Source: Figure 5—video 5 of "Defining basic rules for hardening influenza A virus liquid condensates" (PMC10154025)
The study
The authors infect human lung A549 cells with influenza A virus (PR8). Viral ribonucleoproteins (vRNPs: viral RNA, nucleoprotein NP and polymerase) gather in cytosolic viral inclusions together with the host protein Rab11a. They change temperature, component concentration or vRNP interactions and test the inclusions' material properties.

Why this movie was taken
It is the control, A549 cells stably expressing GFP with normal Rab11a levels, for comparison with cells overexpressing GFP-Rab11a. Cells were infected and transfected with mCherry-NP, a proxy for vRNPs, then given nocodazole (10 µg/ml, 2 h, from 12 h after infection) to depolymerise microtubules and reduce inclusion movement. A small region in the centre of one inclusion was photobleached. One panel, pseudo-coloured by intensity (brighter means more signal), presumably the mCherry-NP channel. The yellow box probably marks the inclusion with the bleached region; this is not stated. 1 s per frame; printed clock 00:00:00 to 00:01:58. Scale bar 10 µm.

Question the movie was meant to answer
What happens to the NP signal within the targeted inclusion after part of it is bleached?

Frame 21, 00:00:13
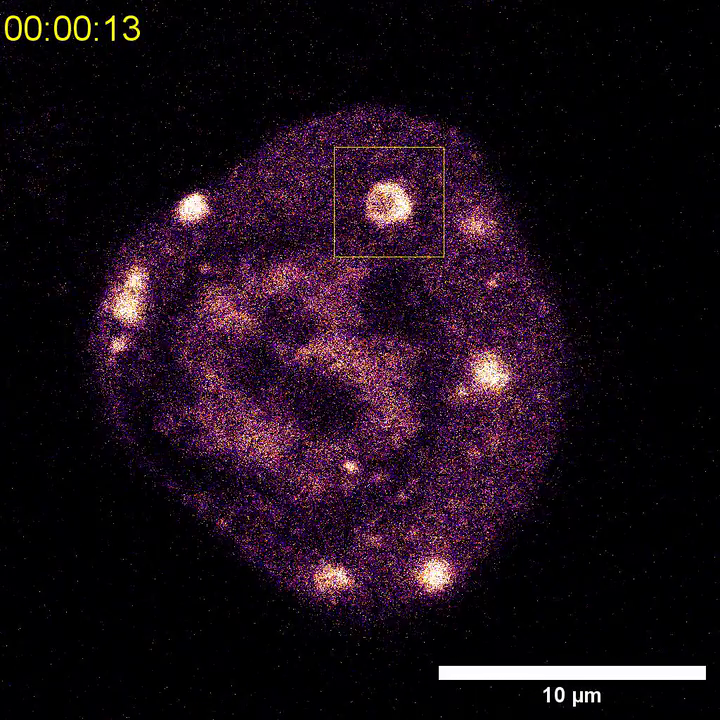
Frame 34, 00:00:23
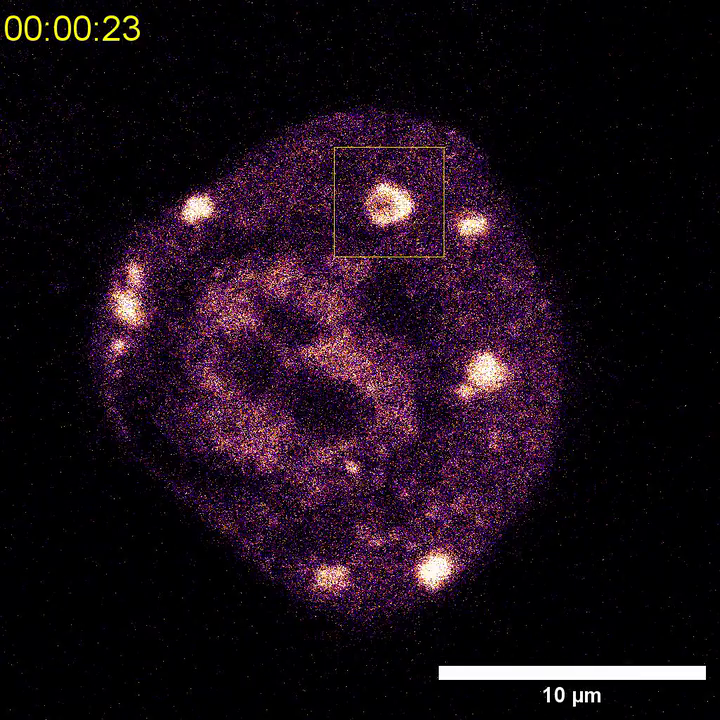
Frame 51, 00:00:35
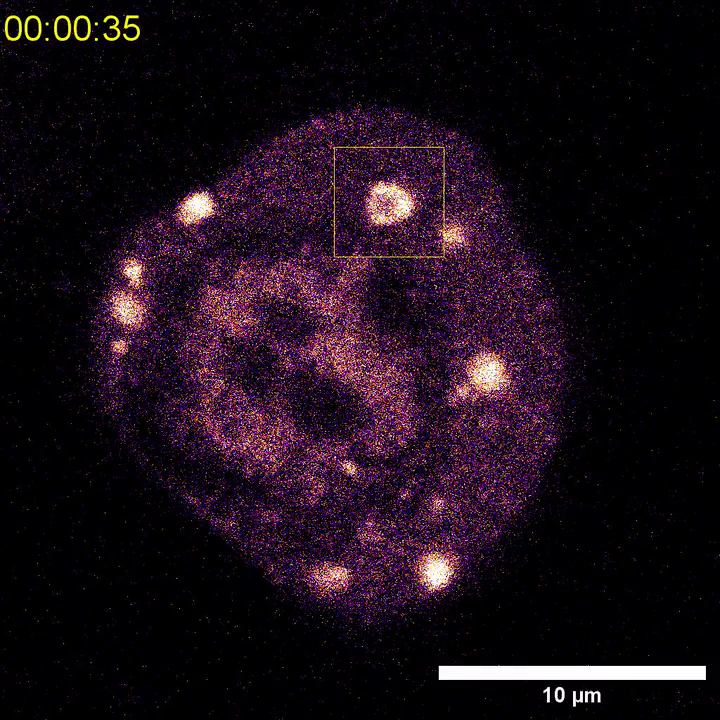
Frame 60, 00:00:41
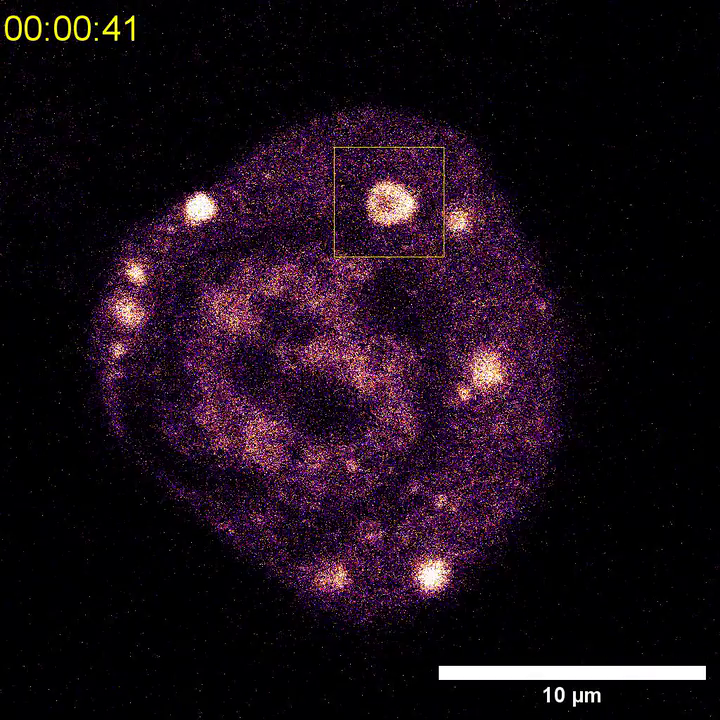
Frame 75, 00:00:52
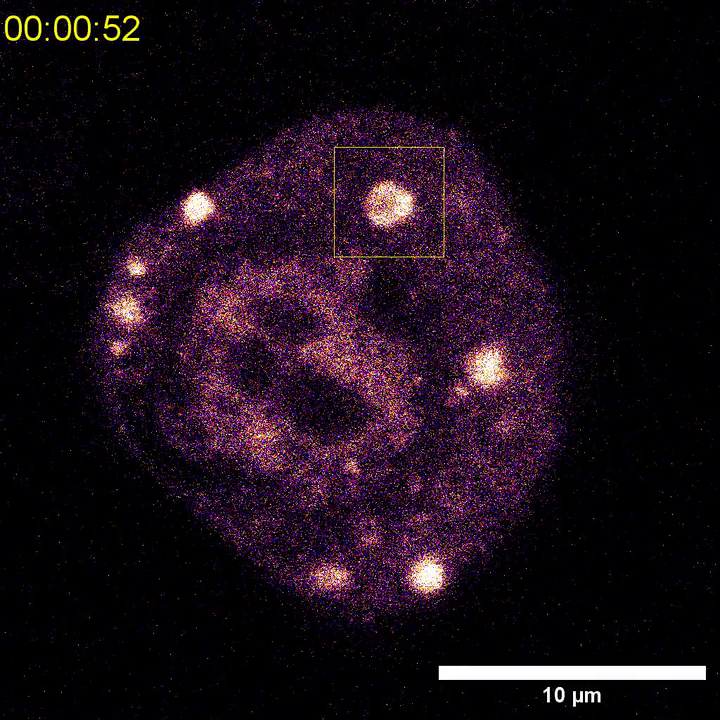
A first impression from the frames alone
An elongated cortical inclusion splits without microtubules, giving a row of three bodies along the cell edge; the daughters approach again without fusing and then separate. Seen: the elongated body develops a waist from about 10 s and is two bodies by about 27-29 s. They draw close again around 77-90 s, nearly touching, and end about 1.9 µm apart. A third, smaller body is already present at the other end of the row from the first frame, a detail the notes did not develop. It persists and sits further out, at the very cell edge, in the last frames. Earlier work cited in the notes reports that nocodazole greatly reduces inclusion fission, so this would be a rare event. Inference: a thread or flattened body may be pinching into beads (capillary breakup, or wetting on a membrane tubule), or cortical actin or ER motion may be pulling it apart. The failure to re-fuse at close approach suggests a barrier on the surface, such as Rab11a membranes. Alternative: two inclusions were touching from the start and simply drifted apart.

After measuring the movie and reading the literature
A flu inclusion divides despite a microtubule drug
In a flu-infected cell treated with a microtubule-dissolving drug, an elongated viral inclusion at the cell edge became two bodies within about half a minute and they later came close without merging; whether it was one body at the start is unproven, but a long inclusion clearly broke in one of two other liquid-state movies under the same drug.

The tests that would settle this, a z-stack and photoconversion of one lobe before the split, cannot be run on this single-plane movie. One test came out partly against fission: simulated touching bodies reproduce most of the early appearance with no bridge.

What is seen is one event in one cell. An elongated inclusion at the cell edge becomes two bodies. Their centres are 1.0 µm apart at the start, about 1.6 µm by 50 s, 1.1-1.2 µm during a re-approach at 79-90 s, and 1.8-1.9 µm at the end. The connection is lost between about 23 and 36 s. A third body is separate from the first frame. Averaged early frames already show two maxima and a shallow notch that deepens from about 10 s.

Fission is the likelier reading, at about 60%. At similar distances the dip is shallower before the split (0.60-0.84) than at re-approach (0.27-0.47), and summed signal is nearly unchanged across the split. Pasting the later bodies back together leaves a small excess at the early waist, but the same model over-predicts signal at re-approach, and the size of the excess varies with the template. The large body also moves through focus and the display saturates. A touching pair that drifted apart remains at 30-35%.

Refusal to re-fuse is not established: a dip persists in this plane throughout the re-approach, so contact was never shown and no surface barrier is needed. Beading, ER and actin pulling are untested.

Across three liquid-state nocodazole cells there is one clear break, one probable break (this one) and one cell with none clear. The clear one is in Fig 5-video 6, with excess Rab11a: a long edge inclusion parts at about 68-72 s, its weakest link falling from about 0.40 to 0.10-0.21. At the lowest threshold the halves still appear linked most of the time, so complete separation is not shown at all intensities. The same cell shows a fusion. Fig 6-video 9 shows contact without a break.

The source cites videos 1-4 for fission and videos 5-6 for bleaching recovery; Figs 5 and 6 show only cropped bleached inclusions for this experiment. The nearest paper, Alenquer 2019, says nocodazole greatly reduced fusion and fission. Residual events are therefore expected. What is left as new is a traced example, not a new behaviour, and microtubule loss was not verified in these cells.

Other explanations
1. Two inclusions already in contact, elongated along the row, which drift apart: about 30-35%. For: two maxima at 0-4 s; simulated touching bodies reach most of the observed valleys; in this cell a small body docks on a larger one and stays a visible lobe for tens of seconds. Against: modest excess signal at the early waist.
2. Axial movement or rotation of a tilted pair: about 5-10% as the sole cause, a likely contributor. For: the large body widens and dims at 38-60 s and brightens at 72-100 s. Against: lateral distance rises from 1.0 to about 1.6 µm as the neck is lost.
3. Surface barrier (Rab11a membranes) blocking re-fusion: not supported. At closest re-approach the centres are 1.1 µm apart with a dip between them in one plane, so contact is not shown. There is no Rab11a channel.
4. Capillary beading, ER or actin pulling: untested. The third body was separate from frame 1, so three in a row is not evidence of beading.
5. Residual microtubules that survived the drug: not excluded; no tubulin channel.
6. Drift, splice or frame artefact: unlikely; bodies move relative to each other and only regular duplicate frames were found.

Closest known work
Nearest: PMC6456594 (Alenquer 2019; passages opened). Same: influenza inclusions, nocodazole, position near the plasma membrane; fusion and fission 'greatly reduced' (results) or 'severely impaired' (discussion), not said to be absent; latrunculin A had no effect. Its Fig 2f,g legend refers to fusion/fission events in the presence of the drugs. Differs: no described example of an edge inclusion necking or a long inclusion breaking in the passages read; its figures and movies were not viewable here, so such an event may be in them. New at most: one clear and one probable traced example with timing.
PMC10695400 (passages opened): ER-supported fission and fusion; inclusions in nocodazole large, near the plasma membrane and less motile. No splitting in nocodazole found in the passages read.
PMC7779554 (review, passages opened): cytoskeleton, ER and condensate background only.
PMC10147374 (commentary on the source): abstract only, not opened.

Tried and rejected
- Rigid recombination as a decisive test: R2 was about 0.94 for the early image with two templates and 0.93 with a third, so touching bodies fit well; the re-approach control and free rotation narrowed but did not settle it.
- Matched-distance valley test: first looked decisive; simulation showed orientation alone can give most of the difference.
- Fitted fall of the upper body (479 to 313) with rise of the large body (631 to 735): not read as material flow, because the partition is degenerate while they overlap.
- Break in Fig 5-video 6 re-tested by threshold sweep: two large regions from about 70 s at 0.22-0.30, but one region at nearly all times at 0.10 and again at the last time point at 0.14-0.18. A faint link, blur or contact through neighbours remains, and the weakest link rises again to 0.21 at 80 s and 0.18 at 102 s. A variant restricted to the edge strip failed in several frames because it removed a seed point; only the unrestricted values are used.
- Tracking of the other inclusions failed on wrong start positions and is not used.

